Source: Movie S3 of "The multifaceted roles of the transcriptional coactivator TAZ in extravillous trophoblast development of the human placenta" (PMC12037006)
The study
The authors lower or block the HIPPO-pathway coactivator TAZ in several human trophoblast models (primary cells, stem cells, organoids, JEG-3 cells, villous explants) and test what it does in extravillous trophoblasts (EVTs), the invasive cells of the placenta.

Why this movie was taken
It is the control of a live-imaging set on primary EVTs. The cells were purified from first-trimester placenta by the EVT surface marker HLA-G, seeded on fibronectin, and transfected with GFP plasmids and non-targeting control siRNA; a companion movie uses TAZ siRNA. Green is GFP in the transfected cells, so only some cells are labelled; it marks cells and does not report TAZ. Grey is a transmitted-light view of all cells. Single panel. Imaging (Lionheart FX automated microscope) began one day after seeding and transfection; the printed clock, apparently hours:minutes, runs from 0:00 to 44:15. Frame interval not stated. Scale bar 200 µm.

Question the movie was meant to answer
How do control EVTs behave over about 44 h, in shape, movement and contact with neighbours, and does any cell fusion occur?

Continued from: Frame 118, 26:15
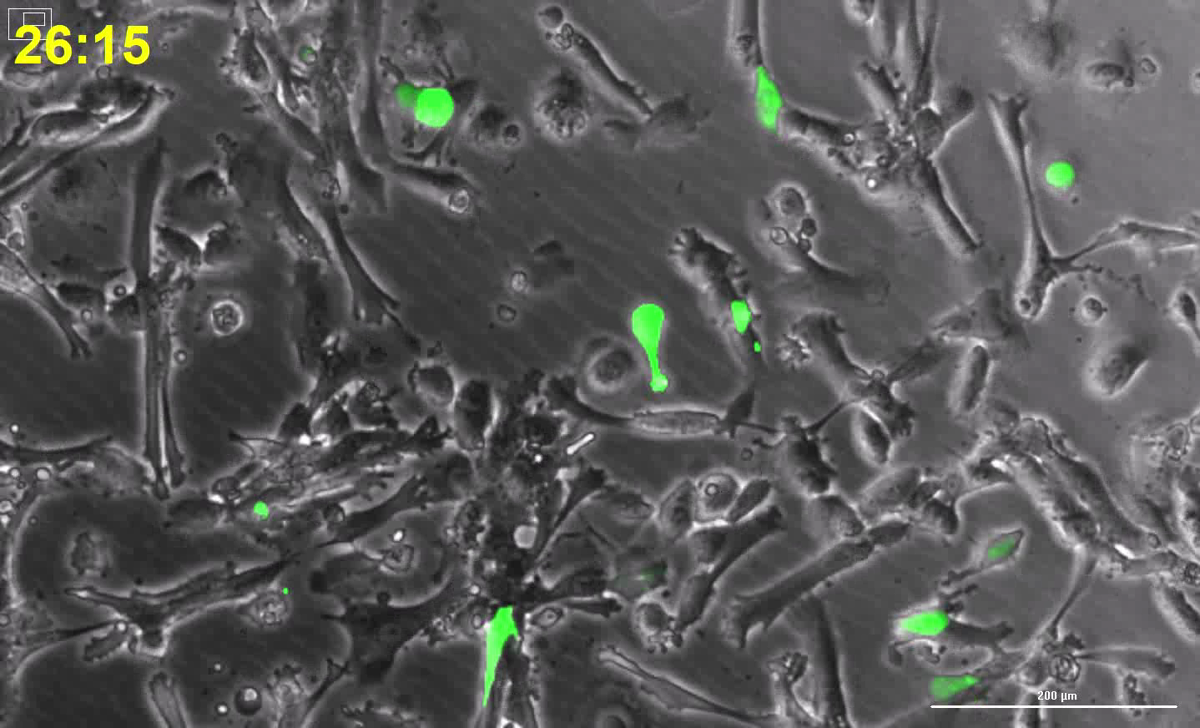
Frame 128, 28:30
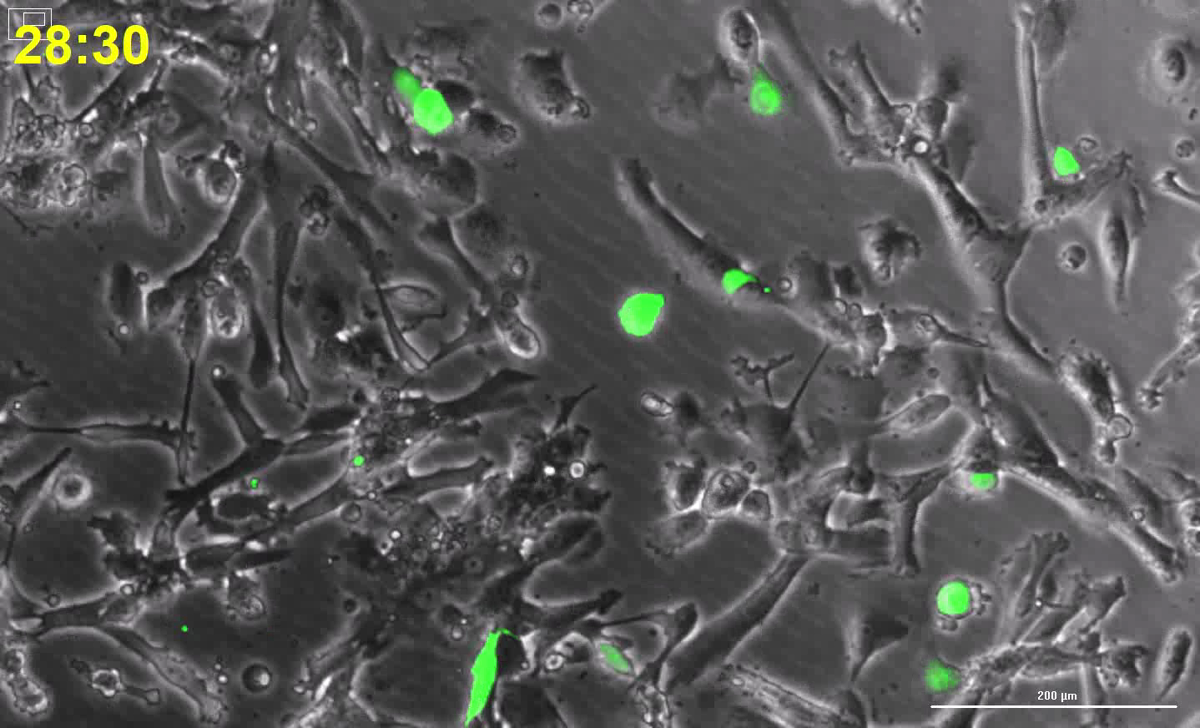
The EVTs keep probing, but their protrusions are short-lived: the central GFP cell's long stalk is gone by 27:00. By 27:45 it has put out a new point on almost the opposite side, which has mostly retracted by 28:30. Rapid actin extension on weak adhesions, then myosin recoil, would fit. The lower bright GFP cell stays drawn out throughout, probably with firmer adhesion.

The right-hand GFP cell turns from round to angular beside spread neighbours, while the bright lower-right one rounds up by 28:30 amid small GFP-negative blebs; whether these belong to it or to an overlapping neighbour is unclear. The dimmer GFP spindle nearby shortens and moves roughly 55 µm into an unlabelled chain. Its GFP ends abruptly at the contact, favouring overlap over fusion.

The EVT carrying the compact GFP body elongates smoothly without filling, while that body keeps its size and signal, which gives no sign of breakdown. The upper pair stays unequal. Unlabelled cells meanwhile link into a long chain by 27:00 and then rearrange; fusion within it cannot be judged.

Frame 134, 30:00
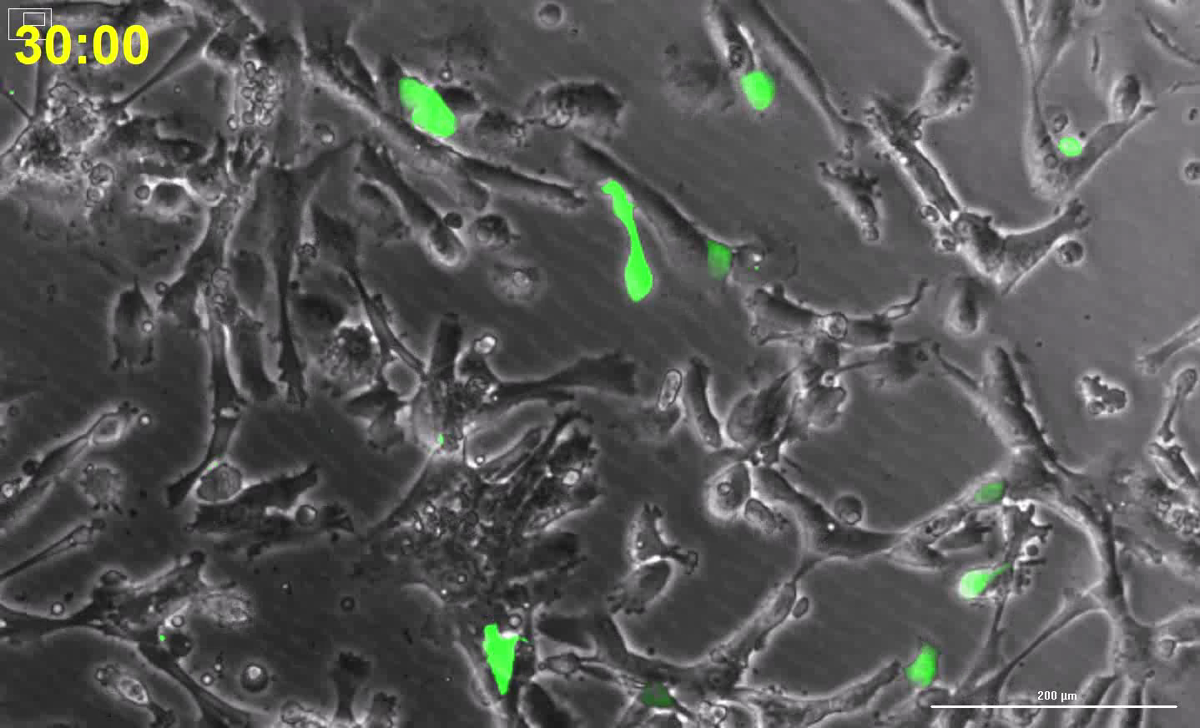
The EVTs turn some probes into net movement. The central GFP cell pushes out a broad, ragged front by 29:15, and by 30:00 it is about 100 µm long with a narrow neck, its tip beside the spindle that carries the compact GFP body. Unlike its earlier probes, its rear has advanced roughly 30 µm, so the front probably gripped fibronectin while myosin pulled the rear forward. The lower bright cell draws in its tail and broadens. Above it, unlabelled cells have packed into a dense, debris-rich cluster. The blebbed lower-right cell grows a process, arguing against death.

The carried GFP body rides along with the spindle and dims by about a third without filling it. Being covered or leaving focus would fit, as would breakdown after engulfment.

The upper pair needs a new reading: its bright-dim difference, clear at 28:30, blurs by 29:15, and by 30:00 the two form one nearly even outline, although the former dim end still reads about a quarter below the rest. Fusion is possible, but the bright cell spreading over the dim one could look the same, especially as the bright signal is saturated. A separate dim cell re-emerging would favour overlap.

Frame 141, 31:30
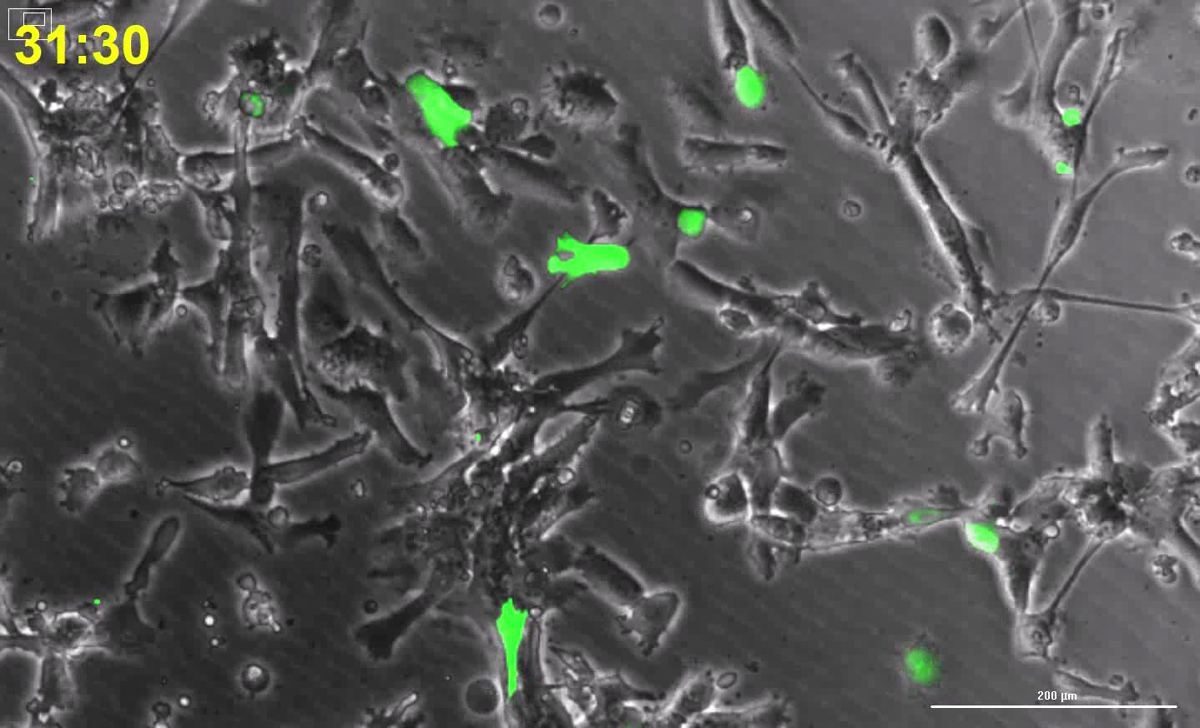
The EVTs recoil and re-aim quickly. The central GFP cell's necked shape collapses by 30:45 as both ends draw in, consistent with weak tip adhesion and actomyosin recoil. By 31:30 it has turned roughly a right angle and pushed out a forked front that meets a thin unlabelled process, which shows no GFP. The lower bright cell stretches into a slender spindle.

The GFP patch on the unlabelled spindle brightens again while staying compact, so its earlier dimming was more likely covering or a focus change than degradation. The right-hand GFP body elongates, then shows as two unequal pieces about 40 µm apart with unlabelled cell bodies between them. One cell covered in the middle, or drawn to a thin neck, is at least as likely as fragmentation; division is unlikely in EVTs, which have largely stopped dividing. The lowest right GFP cell blurs, perhaps lifting off.

The upper pair keeps one outline, now angular and two-pronged, but its former dim end remains dimmer than the rest, which leans toward overlap without excluding fusion. The dim GFP spindle slides about 55 µm along its chain without filling it, arguing against fusion there, and the brighter GFP cell that had been blebbed climbs an unlabelled stalk to join the same chain.

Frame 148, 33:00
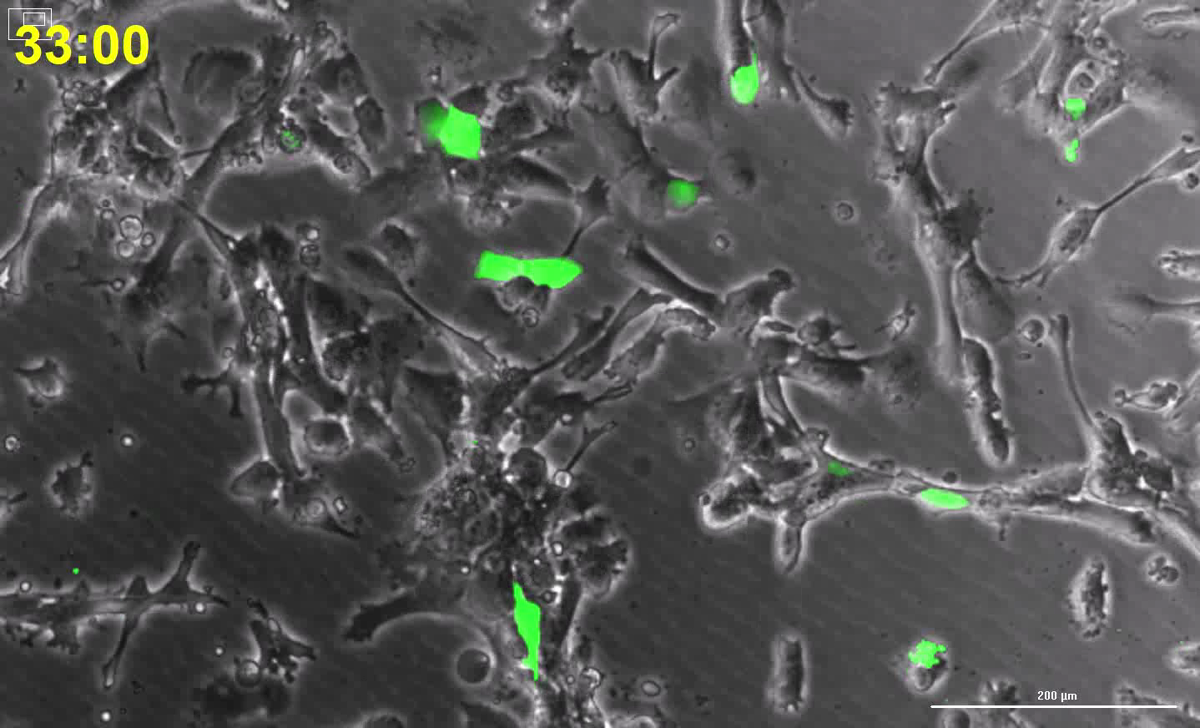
The upper pair now passes the test I set: at 32:15 a dimmer region re-emerges beside the bright GFP cell, and by 33:00 it sits over a distinct grey body with a steep GFP step between them. Freely diffusing GFP should even out across a fused cytoplasm, so overlap now explains the earlier single outline better than fusion, although a thin lobe of one cell could also look dim.

The central GFP cell completes a crawling step. Its forked front resolves into a thin process about 55 µm ahead by 32:15, stretching the cell to roughly 105 µm. The front then broadens and holds while the rear catches up, consistent with firmer adhesion in front and myosin-driven retraction behind. A rounded unlabelled cell beneath it gains no GFP.

Two unequal GFP bodies slide along the straightening unlabelled chain without filling it. The lowest right GFP cell sharpens into a knobbly cluster, suggesting blebbing or fragmentation, probably death.

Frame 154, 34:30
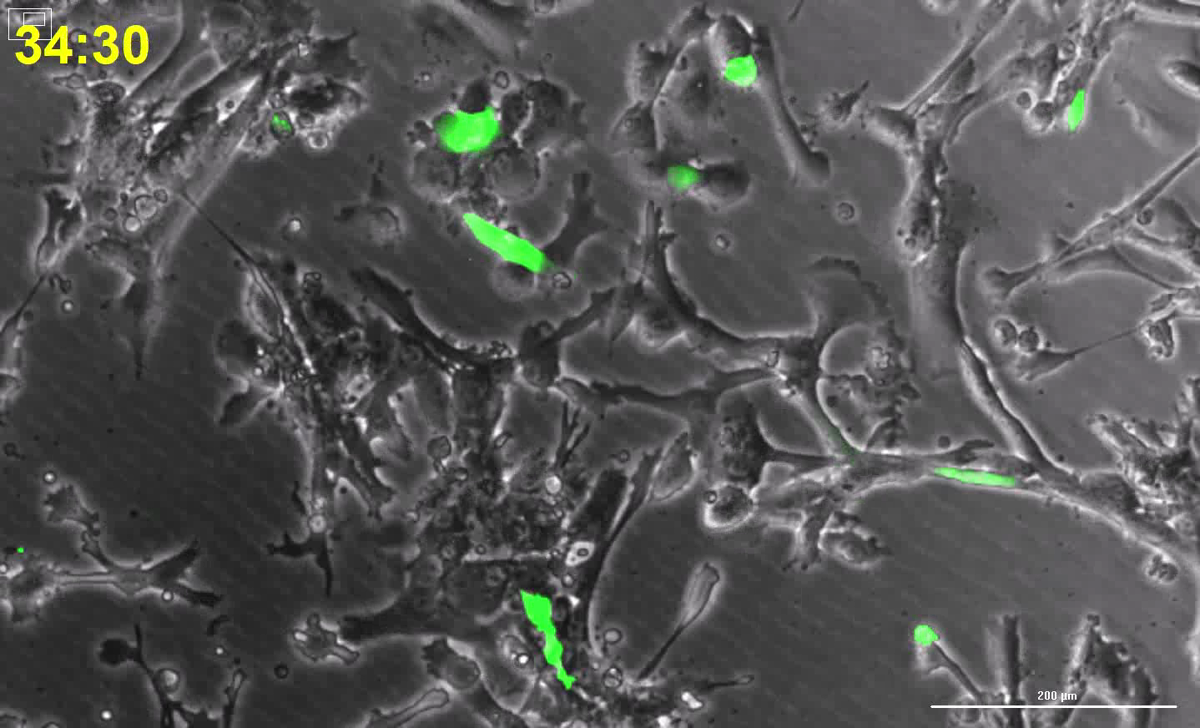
The EVTs are elongating and joining end to end: by 34:30 unlabelled cells form an open network across the centre and right. Contractile cells pulling along shared contacts would produce this, but fusion within the network cannot be judged. Inside one strand, a GFP cell stretches from about 40 to 65 µm and slides forward, while its GFP stays sharply confined, so it is probably crawling along its neighbours.

The central GFP cell sends a thin process toward the upper cluster by 33:45. It then thickens into a spindle as its rear advances roughly 30 µm, again consistent with front adhesion and rear contraction. Unlabelled cells touching it do not fill. The lower bright cell shortens, then re-extends.

The right-hand GFP pieces give way to one compact body, then a smooth spindle, so a single cell that had been partly covered or drawn thin fits much better than fragmentation. The knobbly lower-right cell shrinks to a small ball on an unlabelled stalk, still favouring death. The upper pair's dim region narrows to a rim, consistent with renewed overlap, though fusion remains unresolved.

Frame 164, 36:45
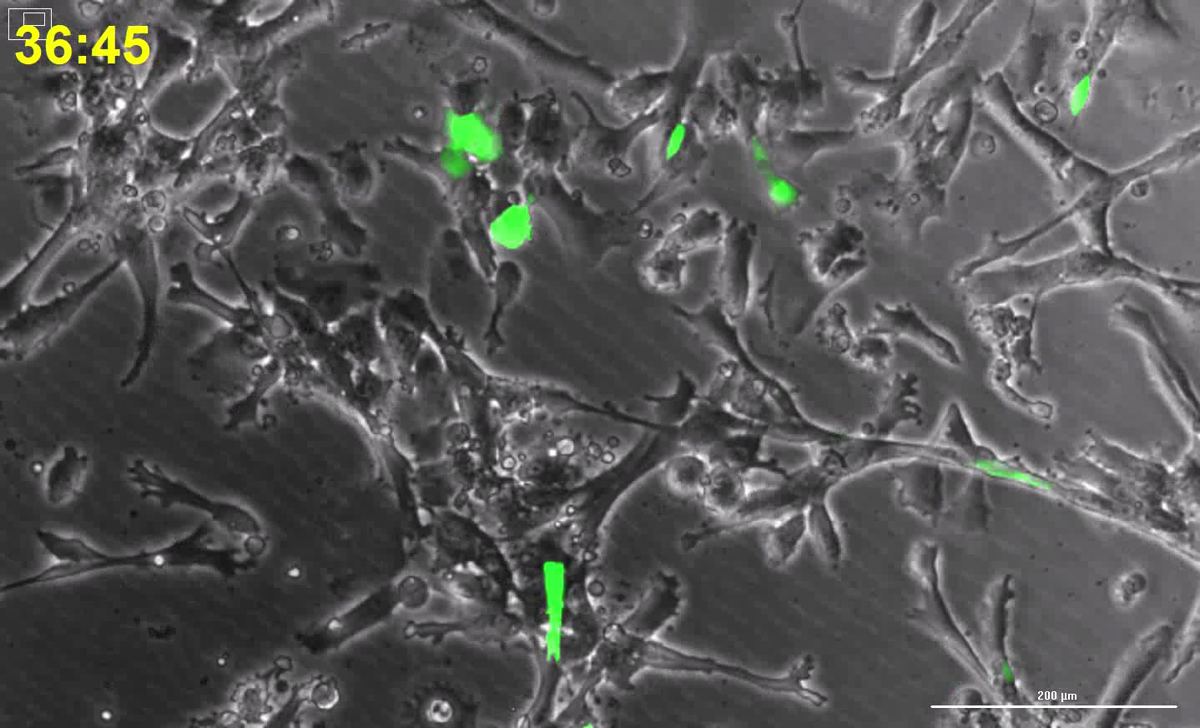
The EVT network is remodelling, not maturing into a fixed structure. Unlabelled cells release the central strands within 45 to 90 minutes, opening a wide gap, while those along the gap's lower edge form a straighter cable by 36:45. Contractile tension that breaks weak contacts and aligns surviving ones would explain both. The GFP cell in that cable slides about 30 µm along it without filling its partners.

The central GFP cell keeps its spindle shape until 35:15, then recoils into a compact body, while the lower bright cell shortens and re-extends. Another GFP cell near the top, compact at 34:30, travels roughly 100 µm by 36:45 and leaves a faint trailing process, so compact EVTs can move quickly. The compact GFP body long carried beside an unlabelled EVT becomes a smooth bright spindle by 36:00; a living cell that had been partly covered explains this better than engulfed remains.

The upper pair now shows a distinct dim body beside the bright one from 36:00, strengthening overlap over fusion. The lower-right GFP ball nearly fades out over its unlabelled carrier, which gains no visible GFP. Leakage after death fits, although dilution below detection or focus change remains possible.

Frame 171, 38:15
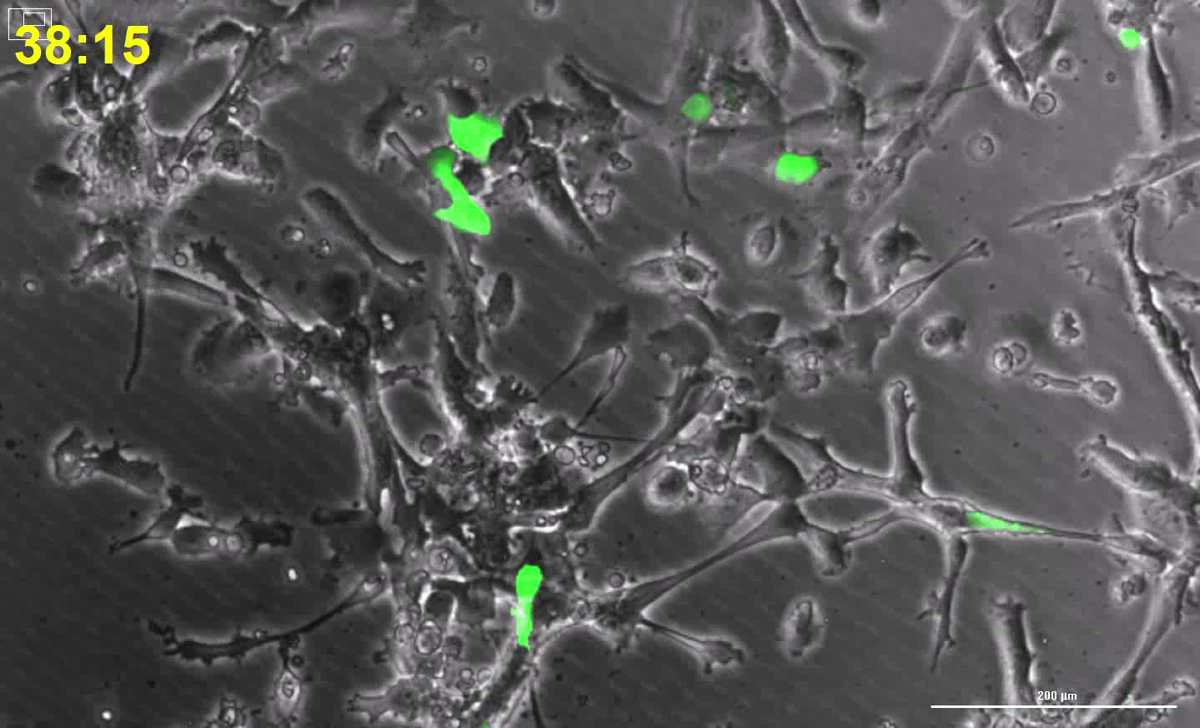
The EVTs pull the network apart and crawl out of it. The unlabelled strand bridging the central cluster thins and bows by 37:30 and survives only as a fine thread by 38:15. Nearby, a cell spreads a broad front into the gap on a thin tail, suggesting that front traction is working against a rear contact that has not let go. The lower cable shifts about 40 µm and becomes branched, yet its GFP cell remains confined.

The central GFP cell broadens into a wedge at 37:30, then stretches to about 70 µm to meet the upper pair's dim body, which now appears to part from its bright neighbour. Parting with GFP still unequal would strengthen the case against fusion there. At the new contact the tip also stays dimmer, favouring overlap, though it is too recent to judge.

The upper-right GFP spindle rounds as it moves about 60 µm, and another spindle rounds and dims, possibly by leaving focus. The dying lower-right ball's GFP disappears without visible transfer.

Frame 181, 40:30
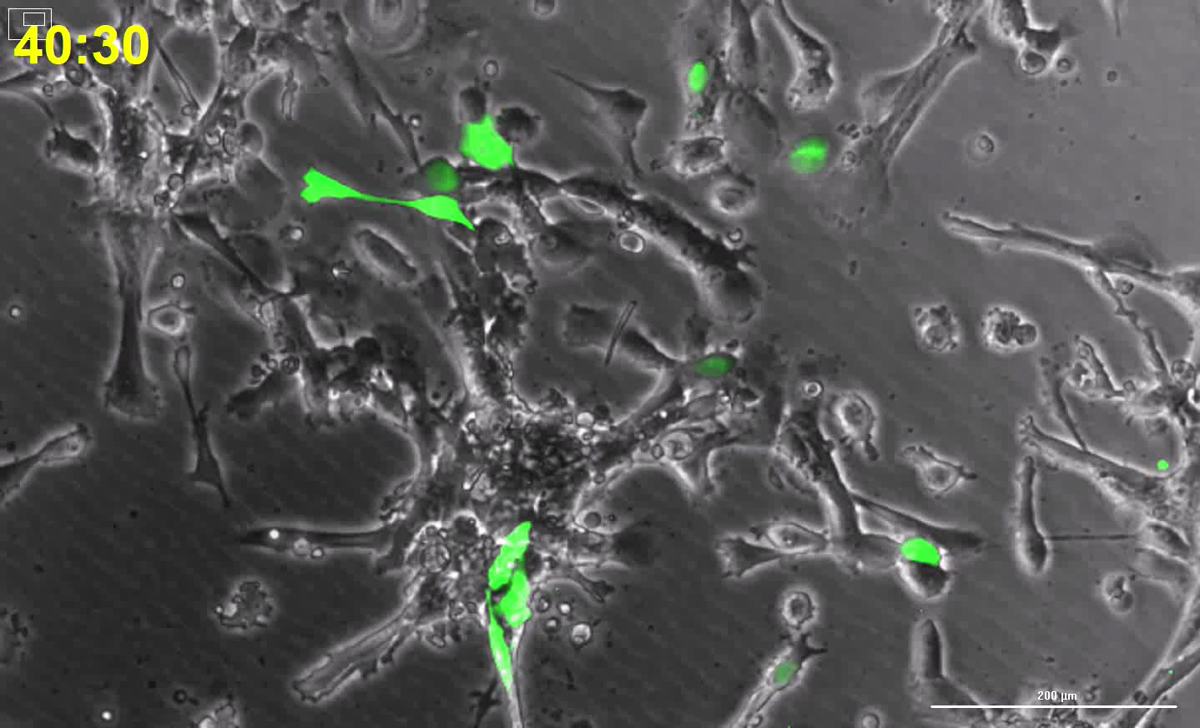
The EVTs draw the middle of the network into a compact hub, while outer strands snap or thin. Contractile pulling on shared contacts would explain both. On the right, the cable lets go, leaving a fine thread by 39:45, and its GFP cell recoils about 60-70 µm into a compact body. Fusion inside the hub cannot be judged.

The central GFP cell releases the upper dim body by 39:00, swings round and stretches into a dumbbell about 140 µm long by 40:30. The dim body stays dim, so that contact was not fusion. It also stands apart from its bright partner, still unequal, giving the parting evidence I wanted against fusion in the upper pair.

A ragged GFP cell enters from below by 39:00 and lies along the lower bright cell by 39:45. Dark gaps favour two overlapping cells, but shared labelling leaves fusion open. Faint GFP patches also appear in two strands; refocusing or arriving cells seem likelier than transfer, though their source is unclear.

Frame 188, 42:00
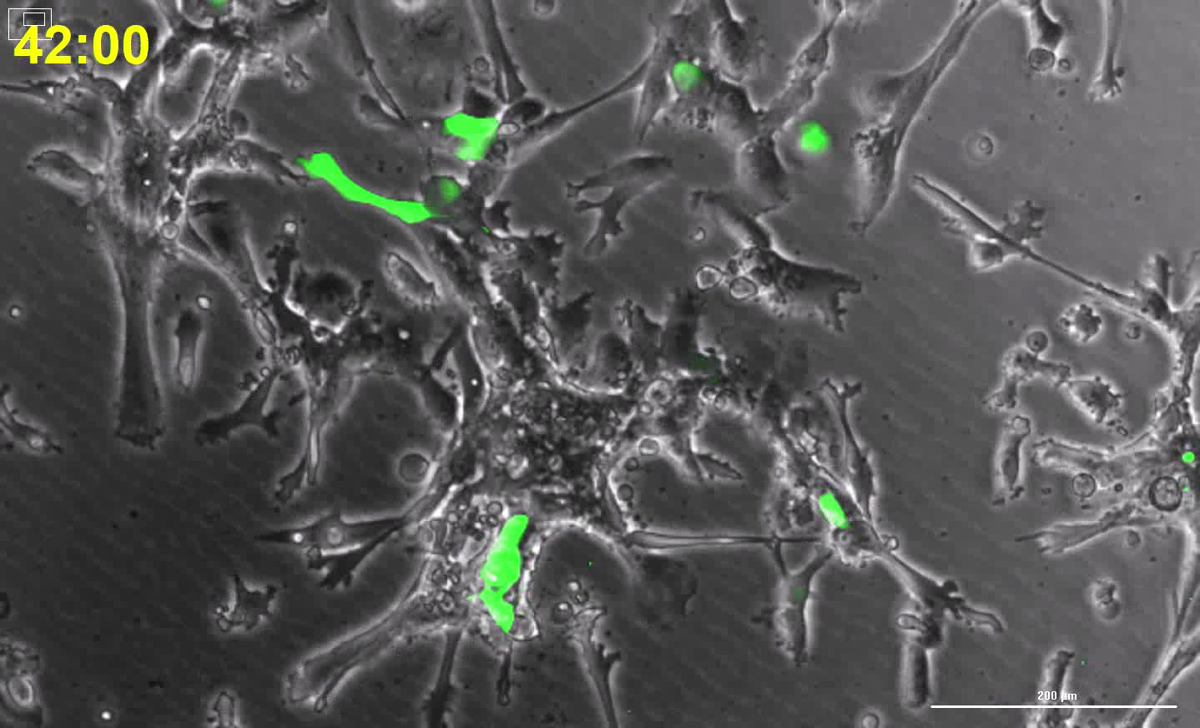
The EVTs swap network connections while the hub persists. The thick arched strand beside the upper pair breaks by 41:15, and unlabelled cells freed along its path spread ragged fronts by 42:00, as if released tension lets them crawl again. Meanwhile a thin, taut process links the hub to the right-hand strand, where the GFP cell glides about 80 µm without filling its partners.

The central GFP cell pulls in its pointed end, shortens to about 115 µm and thickens its neck. A fine thread trails that end at 41:15, and a GFP speck remains on the strand by 42:00, probably membrane torn off at a stubborn adhesion. The adjoining dim body stays unequal, so fusion remains unsupported there.

The lower GFP pair withdraws its long tail and closes its dark gaps into one compact outline. Overlap or fusion could both produce that, and shared labelling cannot separate them. The faint GFP patch in the hub's right arm nearly vanishes; a focus change is likeliest.

